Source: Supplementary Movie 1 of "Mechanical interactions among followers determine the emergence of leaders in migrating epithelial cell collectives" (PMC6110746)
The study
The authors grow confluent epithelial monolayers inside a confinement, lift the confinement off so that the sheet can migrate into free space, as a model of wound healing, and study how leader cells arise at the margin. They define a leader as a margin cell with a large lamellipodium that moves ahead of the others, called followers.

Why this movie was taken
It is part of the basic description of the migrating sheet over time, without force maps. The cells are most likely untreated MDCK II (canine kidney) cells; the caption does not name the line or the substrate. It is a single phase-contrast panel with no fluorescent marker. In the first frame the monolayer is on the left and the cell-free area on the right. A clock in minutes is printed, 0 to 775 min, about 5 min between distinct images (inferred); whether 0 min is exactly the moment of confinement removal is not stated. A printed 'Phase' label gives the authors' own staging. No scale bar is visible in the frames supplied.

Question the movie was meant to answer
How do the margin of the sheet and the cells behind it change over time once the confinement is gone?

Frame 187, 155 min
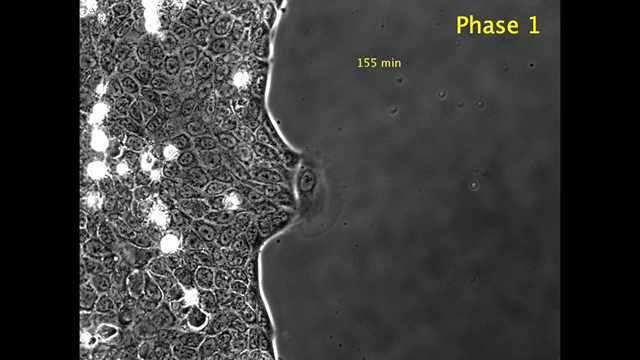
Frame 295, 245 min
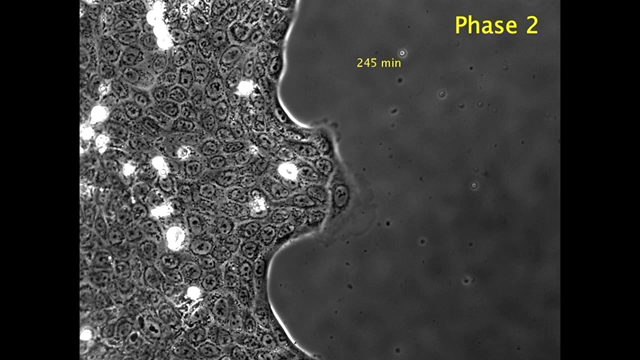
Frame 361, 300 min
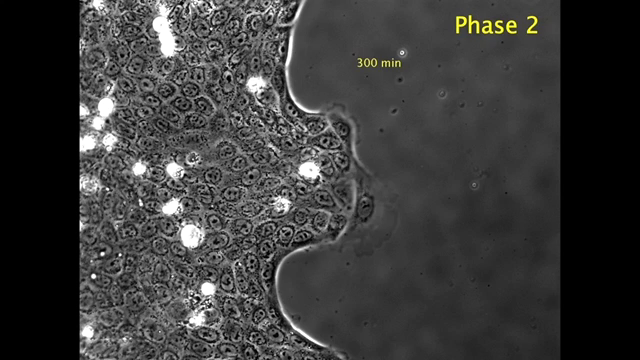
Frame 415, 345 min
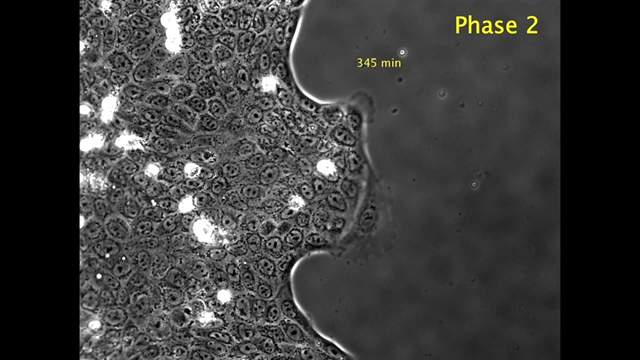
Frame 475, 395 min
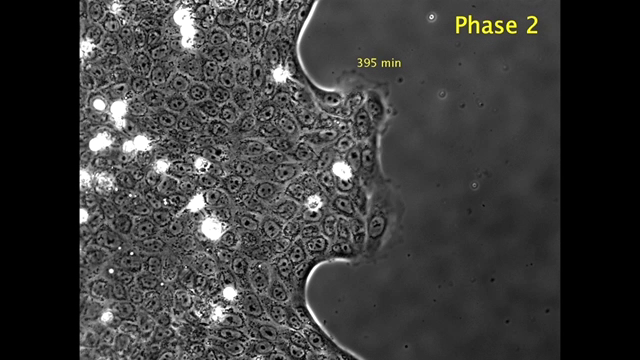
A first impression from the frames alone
Refractile bodies fade while embedded in the moving sheet, suggesting clearance by epithelial neighbours. Seen: a ring-like refractile body present by about 88 to 110 min is gradually replaced by a small phase-dark body between about 288 and 354 min, which seems to persist to about 465 min. The larger body beside it shrinks and dims from about 376 to 500 min. Other bodies stay bright for hours, so a focus change across the field does not easily explain it. Established elsewhere: epithelial cells can engulf dying neighbours. Inference: followers may be digesting corpses while they migrate. Loss of refractility as a dead cell swells, or re-spreading of a live cell, are alternatives. The notes treat these bodies mainly as passive motion markers.

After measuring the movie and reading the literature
Dead-looking bodies turn dark inside migrating sheet
In a crawling sheet of kidney cells, two of 14 tracked bright bodies that look like dead-cell remnants faded away over hours, and one of them shrank into a dark body that stayed beside a living cell's nucleus; whether that cell had swallowed it was not tested.

Epithelial cells can eat their dead neighbours. The question was whether this movie, made to stage leader cells at a wound margin, happens to show followers doing so. The decisive test, whether the body lies inside a neighbour, cannot be run on a single phase-contrast channel, and motion did not settle it. What follows is one clear case.

The observation holds up. A domed cell in the follower region breaks into bright blebs between 50 and 55 min, and a ring-like refractile body rounds up there. Its excess brightness peaks at 150 min and falls nearly five-fold by 300 min; its core goes from near-white to near-black by 360 min. The dark body forms inside the rim of the same object, so it is not a replacement. A dark spot then stays 7-10 px from one nucleolus to about 650 min while both travel some 120 px, but after about 480 min its size fluctuates and the tracker may have switched to a nuclear feature. The larger neighbouring body loses two thirds of its signal between 200 and 500 min and ends as a bright dot and dark granules.

This is not the usual fate. Of 14 bodies measured, one became a compact dark body, two faded fully, a third faded without a dark stage, nine were still bright when last measured and two were unresolved. Several of the nine dimmed by a third or more. Sharpness was steady during the main transition and fell somewhat later, so focus does not explain the ring body, though it may add to the late fading of its neighbour.

Engulfment is plausible but unproven. Shrinkage, darkening within one outline and a steady place beside one nucleus fit a phagosome. A remnant lodged on or between cells and decaying unaided is the serious rival, since bodies that stay bright move with the sheet just as closely. Re-spreading of a live cell is unlikely, as no new nucleus appears. I put uptake at about 0.6 for the ring body and 0.45 for the other.

It did not repeat in the two scratch-wound movies, in the tracks inspected. The parts of the source paper I opened, Figs 1 and 4 and the text around them, do not discuss it; Figs 2, 3 and 5 stayed unopened. Clearance by epithelial neighbours is long established, and slow phagosome maturation is reported in another non-professional phagocyte. What is left is a marker-free record of one body's transformation in an advancing sheet: a likely instance of a known process, of modest interest.

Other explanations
1. Corpse lodged on or between cells that lyses or breaks up without being engulfed (about 0.32 for A, about as likely as uptake for B). For: co-movement is no different from debris; B breaks into fragments; several bodies that stay bright dim partly. Against: A becomes a compact sphere darker than background and keeps its place beside one nucleus.
2. A live rounded cell re-spreading or leaving mitosis (about 0.04). Against: no new nucleus appears at the site, the dark body is smaller than the adjacent nucleus, and brightness lasts over 3 h (established knowledge).
3. Detachment or replacement by another object (about 0.02 for the transition at 300-360 min). Against: the dark core forms inside the continuous ring. After 480 min a tracker switch is a real possibility.
4. Focus or exposure drift (about 0.02 for A). Against: 9 of 14 bodies still bright and steady sharpness during A's transition. A small late contribution for B is not excluded.

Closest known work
Nearest opened: PMC5712531 (passages), a review stating that epithelial cells are long known to engulf apoptotic cells, with kidney epithelium listed. Same process; it centres on the fly ovary. What is left as new is only a marker-free phase-contrast time course of one body (of 14) in a migrating sheet, with uptake unproven.
PMC3485219 (passages): in smooth muscle cells, phagosomes with apoptotic-type particles reach lysosomes later than opsonised ones. Same idea of slow handling; different cells and markers.
Not opened, abstracts only: PMC13522565 (zebrafish epithelium engulfs apoptotic cells without losing cohesion) and PMC11390485 (hair follicle stem cells digest corpses); PMC10837083 (intestine) and PMC13181137 (prostate), a check.
The searches found none that follows a corpse in phase contrast in a migrating MDCK sheet.

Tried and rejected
Co-movement as proof of uptake: rejected, bodies that stay bright move with the sheet just as closely. Census of dark blobs: not specific, it picks up nucleoli and gaps. A dark blob cluster at lower left, 180-280 min, has no compact bright precursor and fades by about 300 min, which shows that dark blobs can also arise another way. First passes on Movies 2 and 3 failed because frames repeat; redone in a check. Fading as the general fate of bright bodies: rejected, 9 of 14 were still bright when last measured. Not run, no calls left: body-to-nucleolus distance for comparison bodies.

